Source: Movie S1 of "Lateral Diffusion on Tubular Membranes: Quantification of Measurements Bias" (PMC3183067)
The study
The authors combine computer simulations, artificial membrane tubes and cultured rat neurons to ask how the tubular shape of a membrane affects diffusion measurements made by tracking single particles.

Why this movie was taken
It shows the artificial, cell-free system. A giant unilamellar vesicle (left) of sphingomyelin and cholesterol (1:1 molar) has a thin lipid tube (right) pulled from it. In this set-up the vesicle is held by a micropipette on its left, whose suction sets membrane tension and so tube diameter, and the tube is pulled by an optically trapped, streptavidin-coated bead at its right end. A trace (0.01 mol%) of biotinylated PEG-lipid anchors streptavidin-coated quantum dots (QD625); bright spots are quantum dots, which can blink. Single-panel greyscale epifluorescence, 100x objective. Acquisition interval 15.7 ms; printed clock 0 to 15.7 s; played about 2x slowed; many file frames are repeats. Scale bar 5 µm. The diameter of this tube is not stated.

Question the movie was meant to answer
Can individual labelled lipids be seen and followed on the tube, and how do their positions change over time?

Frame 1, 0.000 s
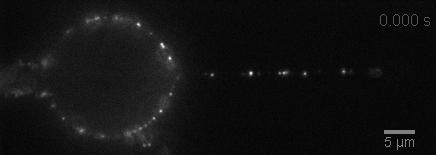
The membrane here is a cell-free lipid sheet in two connected shapes: a giant vesicle about 20 µm across and a thin tube about 30 µm long drawn from it. Pipette suction sets the tension. Tension, which favours a narrow tube, balances bending stiffness, which resists tight curvature, and the pulling force at the bead keeps the tube extended. In other work such tubes are usually tens to hundreds of nanometres wide [PMC6334941]. Sphingomyelin and cholesterol at 1:1 typically pack into a liquid-ordered bilayer, stiff but still fluid, so anchored lipids should wander thermally, without motors or cytoskeleton.

Each quantum dot reports a PEG-lipid anchor, or perhaps several, since streptavidin can bind more than one biotin. The experiment asks how those anchors spread along the tube, where axial movement can be followed directly and movement around the circumference can appear only as a small sideways shift.

At this moment the tube is already pulled and taut: its dots lie on one straight line between the vesicle and a dim, diffuse patch near the far end, probably quantum dots out of focus there. Several dots are well separated and trackable, while a tight group mid-tube may be hard to tell apart. Dots stud the vesicle's rim, where the focal plane cuts it, and two labelled lines at the left mark membrane aspirated into the pipette. One frame cannot show mobility.

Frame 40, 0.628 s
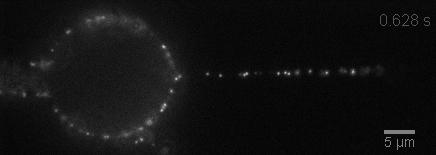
The anchored lipids are moving along a tube that itself stays taut and straight, as expected for thermal wandering in a fluid bilayer. The group about 10–12 µm from the neck changes its internal spacing but stays in place, whereas the mid-tube group spreads from about 1 to 3 µm, mainly because its outer dot moves over 1 µm toward the far end. One relatively isolated dot past mid-tube, if it is the same dot throughout, shifts by a few tenths of a micrometre per 0.1 s and remains within about 1 µm of its start. While several dots move outward, the inner edge of the mid-tube group and a bright dot in the group nearer the vesicle move neckward, which argues against lipid flow.

More dots are visible on the tube now, but this is probably not influx. Dots near the vesicle come and go within about 0.1 s, several micrometres from the neck, too fast for diffusion at this pace, so blinking is likelier.

The diffuse patch near the tube's far end splits into two soft rings, as expected of defocused dots. Rim dots sharpen and blur too, probably as they move along the curved vesicle through focus.

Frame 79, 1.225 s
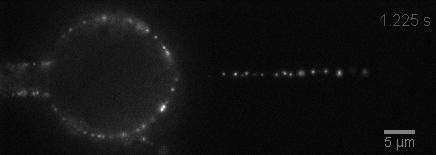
The anchored lipids keep wandering independently along a taut tube. The tight cluster nearest the vesicle has loosened: its dots spread from about 1 µm to nearly 2 µm. Its members run together near 0.8 s, so identities are uncertain, but one label ends about 1 µm or more closer to the vesicle, while the next dot toward the neck moved about half a micrometre toward the far end. Such opposed motion fits diffusion and argues against a permanently bound aggregate or bulk lipid flow.

Blinking gains support. That neighbour dims for about 0.2 s and brightens again nearby, whereas the dot closest to the vesicle holds its position, then fades. No dot is seen crossing the empty stretch of tube beside the neck, so nothing here requires exchange with the vesicle.

On the vesicle's tube-facing rim, a small group merges and separates, ending as a bright pair, probably through chance overlap, blinking and focus rather than binding.

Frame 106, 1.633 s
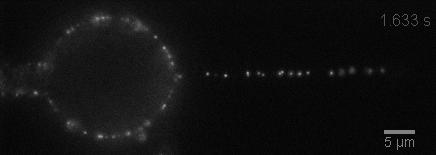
The anchored lipids continue to wander along the tube without a common direction, and blinking again explains much of the turnover. The dot nearest the vesicle had almost vanished but is bright again by about 1.4 s, within roughly half a micrometre of where it faded, and no dot is seen crossing from the neck. It was probably dark, not gone.

Past mid-tube, two neighbouring dots separate from about 2 to nearly 4 µm. If identities hold, each moved under 1 µm, in opposite directions, again favouring diffusion over flow. Nearer the vesicle, two dots about 1.3 µm apart become one close spot within about 0.06 s, so blinking may be mistaken for movement there.

A dot also appears almost 3 µm beyond the last one previously visible, showing that labelled membrane extends farther. The bright rim pair dims almost in place, so blinking or defocus is likelier than departure.

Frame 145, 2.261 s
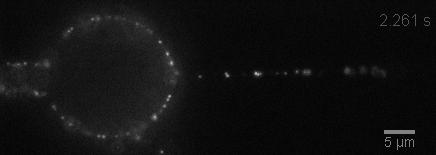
The anchored lipids keep diffusing independently while the tube stays straight. The dot nearest the vesicle drifts about 1.2 µm toward the neck, mostly in small successive steps, and its brief dimming near 2.17 s does not break its path. Its neighbour at first moves the same way by over half a micrometre, then turns back slightly and goes dark by 2.14 s. Meanwhile another dot lights up about 2 µm farther out at 1.98 s and runs over 1 µm neckward in 0.3 s, nearly to the neighbour's old place, so the two could pass for one label. The cluster beyond mid-tube barely shifts, or edges toward the far end, so these neckward runs are probably chance rather than lipid flow. A one-way run this short is also expected of a random walk, so a single track cannot yield a diffusion coefficient.

A faint dot appears for about 0.1 s in the previously empty stretch beside the neck. It may have entered from the vesicle or blinked on there.

Farther out, two dots draw together without lasting evidence of binding. One nearby dot is lost, and the tube's end blurs, probably through defocus, making identities there unreliable.

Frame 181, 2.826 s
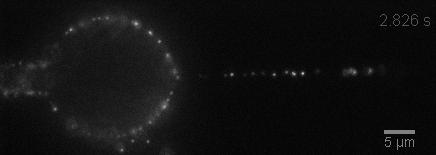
The anchored lipids keep diffusing without a shared drift, but some now make little net progress. The dot nearest the vesicle, which drifted neckward before, stays within about 0.3 µm for nearly 0.5 s, then dims almost in place. A random walk can pause like this by chance, so it does not establish trapping, and blinking probably explains the fading.

The bright spot in the vesicle-side half gives way to dimmer dots, resolved about 1 µm apart by 2.45 s. The next spot toward the vesicle also ends as two dots about 1 µm apart. If these are the same particles, several anchors were overlapping rather than bound together, though blinking on of a neighbour could mimic separation.

On the vesicle's lower rim, dots regroup within 0.1 s as they move over a two-dimensional surface and through focus. Below it, two dots just outside the membrane hold nearly the same positions from 2.73 to 2.83 s. Free quantum dots should scatter faster, so these are probably attached to other lipid material.

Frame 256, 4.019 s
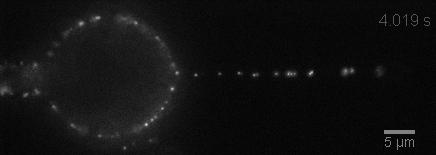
The anchored lipids keep diffusing without a common direction. Just outside the neck, a dot brightens and dims repeatedly at nearly the same place, about 4 µm from the vesicle, and ends roughly 1 µm closer. Because its successive positions are so near one another, this is probably one blinking quantum dot, perhaps the one that had just dimmed, rather than a series of arrivals.

Farther along, a pair opens from about 1 to 3 µm if identities hold, with its members moving oppositely, while a mid-tube dot stays within about 0.8 µm. The same fluid membrane can give both outcomes by chance.

At the mouth of the tube, a rim dot moves out from about 3.1 s, reaches nearly 1 µm beyond its start by 3.5 s, and is back on the rim by 3.65 s. Its steps are small and it dims but never clearly vanishes, so one anchor probably explored the continuous vesicle-tube junction and returned without moving deeper into the tube.

On the vesicle's tube-facing rim, a bright dot probably creeps 1–2 µm toward the neck while others regroup. Dots beneath the vesicle persist nearby for over a second, supporting attachment to other lipid material.

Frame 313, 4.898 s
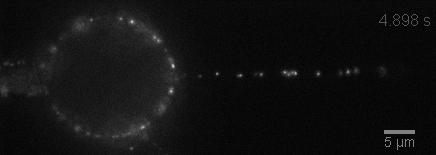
An anchored lipid passes from the vesicle into the tube. Two overlapping labels at the tube's mouth separate by about 4.1 s: one stays on the rim, while the other moves outward through about 0.5 µm at 4.40 s to roughly 1 µm beyond the rim by 4.5 s. It is visible in successive frames with steps of no more than about 0.3 µm, as expected of diffusion across a continuous membrane, so one dot blinking off as another blinks on is now an unlikely explanation. It lingers near 1 µm and dims at about 4.9 s.

On the tube, the next two dots approach each other, from about 3.8 to 2.7 µm apart. The inner one lingers within a few tenths of a micrometre for over half a second before moving outward, so the pause was not permanent trapping. A mid-tube dot probably joins the neighbouring cluster by 4.3 s, whereas the dot beyond it ends about 1 µm farther out. These mixed directions still favour diffusion over flow.

Just below the neck, a rim spot alternates between one and two dots while staying local, probably two anchors repeatedly overlapping. Elsewhere, the rim's rapid turnover defeats individual tracking.

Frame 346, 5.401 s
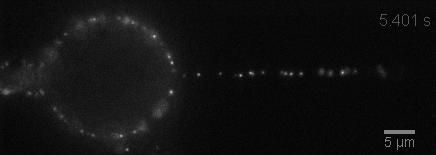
The anchor that moved out from the vesicle remains in the tube without going deeper. It only dimmed near 4.93 s and is bright again by 4.99 s, about 1 µm beyond the rim. It edges outward by roughly half a micrometre, then back, dimming as it returns, as expected for a random walk on a blinking label. Entry therefore need not lead to steady advance.

The next dot stays within about 0.5 µm, while the one beyond drifts outward by a little more, nearly vanishing once before returning close by. Mid-tube, the tight cluster loosens steadily from about 2 to 3 µm as its inner and outer dots move apart. Pulling flow should carry both the same way, so independent diffusion fits better.

On the rim below the neck, the spot again resolves into two and closes, supporting overlap. Farther down, labels spread into broad patches, probably as anchors move out of focus around the vesicle's curve. Softened dots toward the tube's far end make identities there uncertain.

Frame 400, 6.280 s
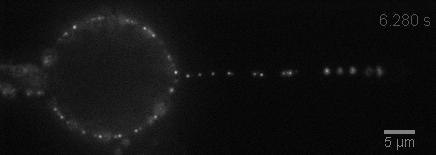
The anchored lipids keep diffusing independently, and a neckward run by two of them tests for flow. The third dot from the vesicle moves about 1.2 µm toward the neck, mostly during and after a dark spell near 5.84 s. The fourth, a bright label, covers nearly 2 µm the same way, passing a dimmer neighbour that ends only about half a micrometre closer. Other labels do not share this motion: the two innermost dots stay within about 0.5 µm, and the next pair outward closes from about 2 to under 1 µm, then reopens, ending with its inner member slightly farther out. Flow through a uniform tube should carry them all, so chance steps fit better.

At the neck, a bright dot sits on the rim at 6.12–6.28 s while the innermost tube dot remains 1.5–2 µm beyond it. They are therefore separate labels, and no new entry is seen.

Lower on the rim, the broad patch becomes ring-like, supporting defocus, and a sharp dot appears at its edge, probably a different anchor entering focus. The outermost tube spot barely moves, perhaps because it lies close to the bead.

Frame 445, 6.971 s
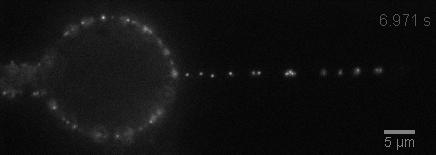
The anchored lipids keep diffusing independently, and this interval shows how endpoints can hide the path. The fourth tube dot from the vesicle moves outward by about 1.3 µm until 6.72 s, then falls back nearly to its start, leaving a dimmer label briefly resolved behind it near 8.5 µm. That spot therefore holds at least two labels. The group beyond, about 11–14 µm from the neck, also shows several labels blinking: a faint dot appears near 11 µm while brighter ones remain near 12.5 and 13 µm, so apparent jumps there cannot be read as one anchor moving. Reversals suit a random walk, and many similar positions at the end do not mean the anchors stayed still.

The mid-tube cluster contracts into one bright spot by 6.85 s, then reopens to about 1 µm, so its labels probably overlapped without binding.

At the neck, the innermost dot approaches to about 1 µm from the rim and returns. A second, fainter dot appears beside it, from entry or blinking, while the bright rim label lingers, then blurs.

Lower down, two rim dots persist from 6.50 s, probably creeping away from the neck, so some rim labels can be followed briefly after all.

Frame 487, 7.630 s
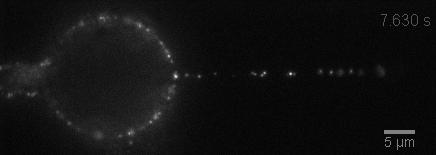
The anchored lipids make little net progress, and much of the apparent turnover is quantum dots going dark. The third tube dot from the vesicle is lost near 7.29 s, then recovers within about half a micrometre of where it had been. The fourth loses most of its brightness near 7.2 s and stays faint in almost the same place, as if one of two labels there had gone dark and left its dimmer companion. The innermost dot approaches to about 1 µm from the neck, dimming on the way, and moves back out, as in a random walk.

At the tube mouth, two rim labels about 0.8 µm apart at 7.41 s become one bright spot by 7.54 s and stay that way. They are probably overlapping; neither is seen entering the tube.

The next group outward shows four dots at 7.41 s, so blinking can easily swap its labels. The mid-tube cluster spreads to nearly 2 µm, merges into one spot and partly reopens, again suggesting overlap without lasting binding. More blurred labels also appear toward the far end, probably by blinking or refocusing.

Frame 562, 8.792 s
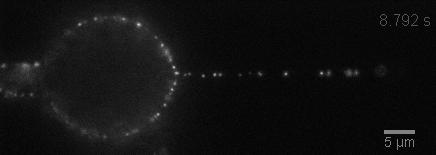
The anchored lipids keep diffusing independently, and a faint one shows why relative motion matters. The dot about 4 µm from the neck creeps outward by roughly 1.2 µm until 8.42 s, then partly returns. A dim dot some 6 µm farther along also edges outward, by nearly 1 µm. Yet the brighter mid-tube dot beyond it ends almost 1 µm closer to the vesicle, so flow carrying the whole membrane one way remains unlikely.

The next dot beyond the creeping one is missing from about 8.0 to 8.4 s, then returns within half a micrometre, as expected of one quantum dot in a longer dark spell. Two dots lie there at 8.79 s, so identity is uncertain.

At the tube mouth, the bright spot opens into several labels, supporting overlap. One or two dots hover 1–2.5 µm out, but none is seen making a complete entry.

Just below the neck, a broad disc gives way to a sharp dot in the same place within 0.2 s, probably a label returning to focus.

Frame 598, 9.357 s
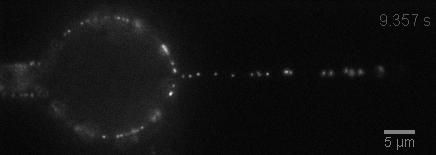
The anchored lipids closer to the vesicle briefly look as if they flow toward the neck, but independent diffusion still explains them better. From 8.98 s, if identities hold, the dots initially about 3, 5, 7 and 10 µm from the neck end roughly 0.5, 1.3, 0.7 and 1.1 µm nearer to it. Uniform flow should carry the whole tube, yet the dot about 13 µm out barely moves and those farther out show no matching shift. If rising tension were narrowing the tube and returning membrane to the vesicle, displacement should be greatest near the neck; instead the innermost of these moves least.

A dim dot just outside the mouth is unseen from 8.98 to 9.17 s, then returns at nearly the same place, probably after a dark spell, although a new entry could mimic this. A bright label on the rim beside it stays within about half a micrometre without entering, so proximity alone does not show exchange. Farther up the rim, a broad patch sharpens into a bright streak, probably several labels coming into focus.

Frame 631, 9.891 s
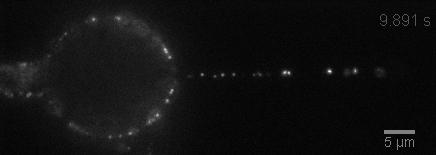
The neckward run of the last interval does not continue, which supports chance diffusion over flow. If identities hold, the dot about 3.5 µm from the neck moves outward by roughly 1 µm until 9.73 s, then slips partly back, while its inner neighbour and the dot about 9 µm out stay within about 0.4 µm.

The label about 6.5 µm out is dark at 9.45 s and returns as two touching dots, which separate to about 1.3 µm within roughly 0.15 s and remain apart. Two anchors therefore probably overlapped there, or one blinked on, so my earlier track of that dot may mix two molecules.

Farther along, one of two dots is lost while the other creeps outward by about 1 µm, nearly to its partner's old position; endpoints alone would have confused them.

At the tube mouth, the innermost tube dot vanishes by 9.45 s, from blinking or return to the vesicle. The rim label there blurs and disappears without visible entry.

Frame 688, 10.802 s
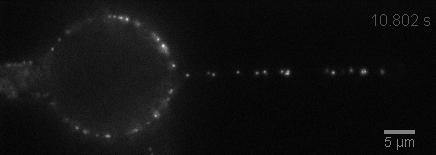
The anchored lipids keep diffusing independently, and two of them show an encounter almost from start to finish. The dots about 4 and 6 µm from the neck close from about 2 µm to 0.6 µm by 10.33 s, mainly because the inner one moves outward. They appear as one brighter spot at 10.49–10.65 s, then reopen to about 0.7 µm. The extra brightness fits two labels overlapping rather than one going dark. The reopening argues against lasting binding, although the dots may have passed each other on opposite sides of the tube, so identities afterward are uncertain.

The next two dots both move outward by over 1 µm until 10.33 s, but the outer one then turns back; by the end only one is visible. A group about 18 µm out barely shifts, again favouring diffusion over flow.

The dot about 2 µm outside the neck probably becomes the flickering dot nearer the tube mouth: it fades from 9.9 s, and faint successive positions lead to about 1.2 µm by 10.1 s, after which it stays within about half a micrometre. It came from the tube side, so its appearance at the mouth is not evidence of a new entry.

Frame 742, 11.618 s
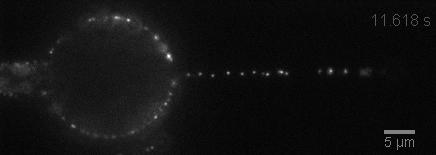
The anchored lipids keep diffusing independently, and the pair that had just overlapped now parts for good within this interval. From about 11.2 s, if identities hold, its inner dot walks toward the neck in steps of under half a micrometre while its partner stays put, widening the gap from 0.7 to about 2 µm. That weighs further against stable binding between them.

A dot about 8 µm out appears abruptly at 11.05 s without its neighbours moving into that position. It is probably the one lost at the end of the last interval, returning from a dark spell. Together these events leave seven or so dots almost evenly spaced. Such order needs no repulsion between labels, because it arises from one separation and one reappearance and may be chance.

The group about 17 µm out merges and reopens again. On the upper tube-facing rim, a bright cluster creeps nearly 2 µm toward the neck, though its members trade brightness and none visibly enters the tube.

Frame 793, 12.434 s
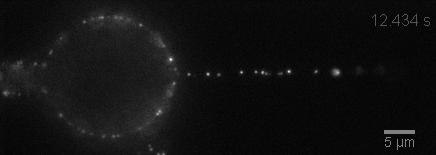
The anchored lipids keep wandering, and within 0.8 s they undo the almost even spacing of the last interval, supporting my reading that it arose by chance. The dots about 4 and 6 µm from the neck close and appear as one spot at 12.03 s, mainly because the outer one moves about 1 µm neckward. They are briefly resolved as two, then one, so overlap and blinking are hard to separate. The dot near 8 µm moves about 1 µm neckward by 11.9 s, returns almost to its start by 12.15 s, then ends about 1.5 µm closer to the vesicle; its last shift, nearly 1 µm within 0.06 s, could be a label swap. Its neighbour near 11 µm stays within about 0.4 µm throughout, so the membrane between them is unlikely to be flowing neckward.

The innermost dot is lost near 11.9 s, about 1.1 µm from the neck, and one reappears near 2 µm at 12.06 s. That could be the same anchor after a dark spell, since diffusion can cover the gap, or another label switching on.

The bright cluster on the upper tube-facing rim stops creeping toward the neck. It resolves into two, dims, then leaves one bright dot within about 1 µm, so its earlier approach was probably undirected.

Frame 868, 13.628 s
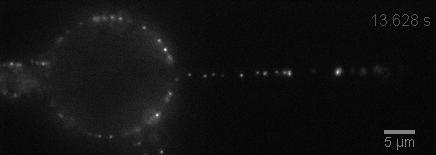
The anchored lipids show mostly short, undirected excursions along the still-straight tube. The innermost dot stays within about 0.5 µm, apart from a brief dip toward the mouth, and the one near 10 µm within about 1 µm, despite over a second of wandering. The spot between 4 and 5 µm from the neck elongates and resolves into two dots about 0.7 µm apart near 13.1–13.3 s, so it holds two overlapping labels, then looks single again. At 13.63 s a dot flashes about 1.4 µm beyond it, while the dot near 7 µm is faint but still there. A flash that abrupt and brief fits a blinking label, not an anchor seen diffusing away.

Near 26 µm, a broad patch sharpens and resolves into two dots about 1 µm apart before merging again. It therefore contains at least two labels moving through focus, so its earlier apparent immobility may partly reflect averaging over several anchors rather than restraint by the bead.

On the upper tube-facing rim, anchors spread into a row of several dots that trade brightness. The brightest lies nearly 2 µm farther from the neck at the end, but it need not be the same label throughout. None visibly enters the tube.

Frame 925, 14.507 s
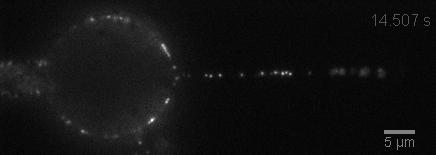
The anchored lipids wander around the tube as well as along it. The pair near 5 µm merges and resolves repeatedly, and near 13.9 s its dots are about 0.5 µm apart along the tube and 0.3 µm apart across it. Such sideways offsets are general: well-separated dots swing about 0.2 µm to either side of the tube's axis, lose their sideways position within about 0.1 s, and do so almost independently of their neighbours. Undulation of the whole tube should move neighbours together, and localisation error is much smaller, so anchors circling a tube roughly 0.4 µm wide fit best.

There is still no shared axial drift. The dot about 10.5 µm from the neck stays within roughly 0.4 µm for the whole 0.9 s. Chance could explain this, or its quantum dot may bind several PEG-lipids and drag more. Its neighbour near 7 µm goes dark twice for about 0.2 s and returns nearby.

On the upper tube-facing rim, several dots form a 2 µm streak at the end. One anchor could not travel that far in one exposure, so these are probably neighbouring labels. A faint dot appears about 1 µm outside the neck, from entry or blinking on.

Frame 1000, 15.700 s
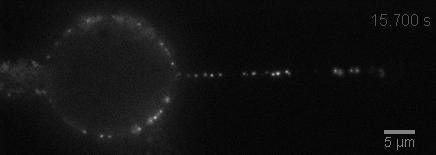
The anchored lipids are still diffusing without shared drift as the recording ends. The innermost bright dot, already established about 2 µm out in the tube, slips to about 1.5 µm by 15.0 s, then works outward in mostly small steps to roughly 3 µm by 15.6 s. The faint dot nearer the neck behaves differently: it falls back from about 0.9 µm almost to the mouth by 14.76 s. An anchor can therefore approach the tube without moving deeper, and the outward run is not a new entry. Another label sits at the mouth from 15.10 to 15.48 s, and faint dots lie just beyond it, from entry or blinking.

Near 5 µm, the inner dot holds its place while its partner disappears and returns within about 1 µm, as expected of blinking. The dot near 10.5 µm now ranges over about 0.8 µm, so my heavier-label guess weakens.

The streak on the upper rim breaks into separate dots, confirming several labels.

Individual anchors are therefore visible and followable on the tube, but blinking and overlap keep most reliable tracks short.

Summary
A cell-free bilayer forms a vesicle and a tube continuous with it. Pipette tension and bending stiffness should set the tube's width, while the bead's pull keeps it extended. Quantum dots report PEG-lipid anchors in this fluid membrane. From 0 to 15.7 s the vesicle moved by only about 0.1 µm and the tube stayed straight while the labels rearranged, so motion within the membrane dominated.

Anchors wandered without lasting shared drift: their average axial velocity was below about 0.1 µm/s and neighbours' steps were almost uncorrelated. A neckward run of several dots at 8.98–9.36 s did not continue by 9.89 s. Neighbours met and parted: two dots overlapped at 10.49–10.65 s, reopened, then separated to about 2 µm by 11.6 s, which fits overlap without stable binding. Dots often vanished and returned nearby, as at about 7.3 s, probably through blinking. Exchange through the neck was visible: one rim label made a round trip to the tube mouth at 3.1–3.65 s, and another moved about 1 µm into the tube at 4.1–4.5 s and remained there past 5 s. On the vesicle, anchors also moved around its curve and out of focus.

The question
The movie largely answers the question. Discrete spots on the tube are clear from 0.000 s, and well-separated ones at 6.971 s and 10.802 s can be followed locally. Positions change by tenths of a micrometre to about 1 µm over fractions of a second to a second, with reversals and no persistent common direction. Over tracked stretches, mean squared axial displacement grows almost linearly for 0.3 s, as diffusion predicts, and corresponds to roughly 0.35 µm²/s; label swaps and lost tracks make this approximate. One dot moved outward 1.3 µm and returned by 6.97 s.

Long identities are insecure because labels blink, overlap and defocus, especially toward the far end. A spot may also carry several anchors or quantum dots. Besides axial motion, dots swing about 0.2 µm to either side of the axis, which probably reports motion around the tube. One tube cannot show an effect of tube diameter on measured diffusion.

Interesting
1. The first 7 µm of tube gained visible labels, from about one on average in the first 3 s to about three by 6 s, then held near three. Entry from the vesicle, as followed at 4.1–4.5 s, probably contributed, but the next 7 µm lost about one label over the same time, so redistribution and blinking could do much of it. Confidence in net entry is low to moderate. Bleaching the tube's labels, using a non-blinking dye, would test for entry.

2. A group about 15–20 µm out recurs, and the stretch just beyond, near 20–22 µm, was nearly empty from about 5 to 11 s. Labels in the group spread as fast as those elsewhere, at roughly 0.33 µm²/s, so local hindrance is unlikely and chance or slow spreading of the starting distribution suffices. Longer recordings of several tubes, mapping density and mobility along each, would test this.

3. The sideways positions of dots fill a band about 0.4 µm wide, change within about 0.1 s and are almost independent between neighbours. Anchors circling a tube of about 0.2 µm radius would do this and could pass one another on opposite walls. Confidence is moderate, since some undulation may add to the band and the label itself adds to the radius. Changing the pipette tension, which should narrow or widen the band, would test it.

